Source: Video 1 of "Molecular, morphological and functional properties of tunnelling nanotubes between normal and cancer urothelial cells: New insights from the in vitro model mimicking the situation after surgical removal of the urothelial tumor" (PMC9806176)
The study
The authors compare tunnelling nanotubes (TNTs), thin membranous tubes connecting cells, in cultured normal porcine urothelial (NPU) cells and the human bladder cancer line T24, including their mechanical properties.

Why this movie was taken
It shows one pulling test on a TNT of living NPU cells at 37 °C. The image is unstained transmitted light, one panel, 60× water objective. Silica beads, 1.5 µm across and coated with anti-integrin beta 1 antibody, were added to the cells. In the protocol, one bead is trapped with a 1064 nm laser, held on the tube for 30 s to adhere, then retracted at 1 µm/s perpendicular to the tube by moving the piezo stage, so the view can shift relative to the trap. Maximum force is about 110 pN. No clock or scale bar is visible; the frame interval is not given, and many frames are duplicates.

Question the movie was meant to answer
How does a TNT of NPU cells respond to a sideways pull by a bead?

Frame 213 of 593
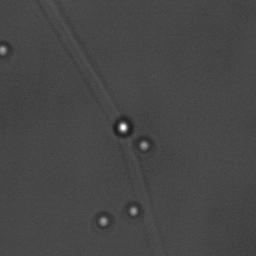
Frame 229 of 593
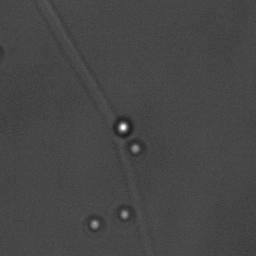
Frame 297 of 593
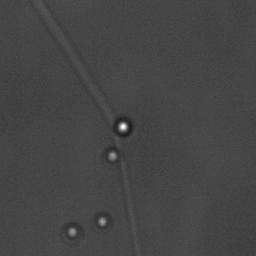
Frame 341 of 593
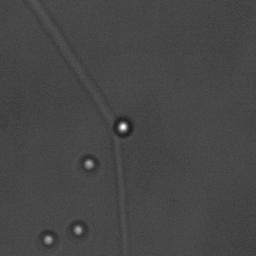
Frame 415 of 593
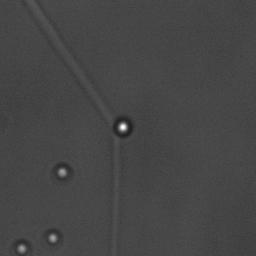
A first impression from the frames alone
The two sides respond differently, and the upper arm creeps back during rests. Seen: at the edge of view the lower arm follows the cells much more than the upper, nearly two fifths against about a sixth in frames 415-489. In the last three rests the upper arm eases back by about 0.1 µm or slightly more while the lower stays still. Inference: a farther upper anchor explains unequal following but does not by itself explain creep on one side while the stage is stopped. Membrane flow from the upper cell, a yielding upper anchorage, or sliding of tube past the bead could. A nanotube with one firm and one yielding end would be an unequal cell connection.

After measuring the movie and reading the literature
Long nanotube arm lags behind a pull
In one nanotube dragged sideways in steps, one side drifted by about a tenth of a micrometre in two of three pauses, and a longer arm that is slow to catch up describes this better than steady stretching or slipping, although the cause was not tested.

The tests that would decide the cause cannot be run: neither end of the tube is in view, its surface carries no marks, and force was not available. One test I could run, faster retreat of the upper arm at restart, has the expected sign but is not significant, and the lower arm shows a larger effect at its outer row. What follows concerns one tube in one movie.

A nanotube between normal urothelial cells is drawn sideways by a trapped bead. The stage moves in steps with pauses, although the Methods describe constant speed.

Seen: in 3 of 3 late pulls the lower arm takes 36-51% of the stage motion near the frame edge and the upper 14-21%. In 3 of 3 late pauses the upper arm drifts toward the pulled side, by about 0.04, 0.13 and 0.11 µm. Only one is clearly outside the noise, one is moderate and one is within it; the lower arm stays within noise. Beads on the glass are too steady to explain the drift.

Inferred: read as straight arms to fixed ends, the unequal following puts the ends about 100 µm above and 30 µm below the bead. The paper's mean length is 105 µm, so a long tube caught off-centre is unremarkable. The reader judged that a farther anchor cannot explain creep on one side. It can, if the tube follows with delay, since the delay of a passive string grows with length squared. Such a string predicts about a pixel of catch-up in the upper arm and almost none in the lower. When one pull-rest cycle is left out, a reversible lag predicts it better than steady creep in 3 of 3 cycles at four of five rows, and 2 of 3 at the outermost. After the bead lets go, the bend takes 11-14 frames to relax and spreads outward, so slow recovery is visible in this tube.

Measurements against this reading: the restart test above; relaxation coefficients that differ between arms, and a recoil coefficient several times too low with a spread exponent of 0.71 instead of 0.5; non-significant but sizeable lag fits in the lower arm; and a tie with steady creep at the outermost row. A small irreversible part is possible. Sideways jumps at the bead show that the contact is not perfectly fixed.

The T24 movie cannot test it. Fig. 4, DataSheet1 and Table1 report neither behaviour. I file it as ordinary lag of a long, soft tube; unequal cell ends are not supported.

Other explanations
1. Irreversible creep: yielding upper anchorage, membrane flow from the upper cell, or tube sliding past the bead (about 0.2, inferred). For: constant creep also beats a fixed anchor (dBIC -6 to -11), ties with lag at row 15 (-11.2 against -11.1) and wins 1 of 3 left-out cycles there; the restart retreat that would refute it is not significant. Against: lag wins 3 of 3 left-out cycles at four rows; with both terms creep shrinks to 0.007-0.017 px/frame at rows 35-85, but 0.030 at row 15.

2. Chance thermal or drift fluctuation (about 0.15). For: 1 of 3 rests within noise, only three usable. Against: same sign 3 of 3, one outside the null range, and left-out cycles are predicted.

3. Bead roll or contact slip (about 0.03 as the main cause). Real here: both arms jump sideways together near frames 44, 83 and 227. Against: late-rest drifts are mostly smaller near the bead and not shared by the lower arm.

4. Stage or focus drift (about 0.02): reference beads <=0.25 px, profiles keep their shape.

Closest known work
Nearest opened: PMC9806176 itself (same movie; bending and U-shape after release reported). Left as new: the numbers for unequal following and the small drift in pauses.

PMC9551289 (opened, passages): AFM on HEK293 TNTs, 79.1 ± 16.2 pN/µm, 'neither homogeneous nor purely elastic', longer TNTs show signs of higher tension; cites lateral bending of HeLa TNTs by tweezers (Chang et al. 2022, about 40 pN/µm; original not found). Same sideways load, no arm-by-arm lag.

PMC8431729 (opened, passages): tweezers and AFM on fibroblast nanotubes; in the passages read, no transverse relaxation of two arms.

PMC10711657 (opened, passages): axial tube pulling to follow actin; different geometry.

PMC6334941 (abstract only): solid bodies inside membrane tubes; not this effect.

Slower relaxation of a longer tensed filament in fluid is established physics.

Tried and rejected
- First centroid tracker failed on the lower arm near beads; replaced by template shifts and masked ridge fits.
- Parabolic lower-arm fit in a check captured beads; discarded.
- Stage, trap and focus drift as cause: too small or wrong pattern.
- Faster retreat at restart as proof of reversibility: used in my first draft, now tested and not significant; dropped as support.
- Curvature change as proof of drag bowing: suggestive in two rests, not kept through the last pull.
- Trap force: jump of about 1.1 px on release, stiffness unknown.
- A check returned no output; rerun as a check.
- Video 2 arms: not trackable; only its stage motion was tracked.

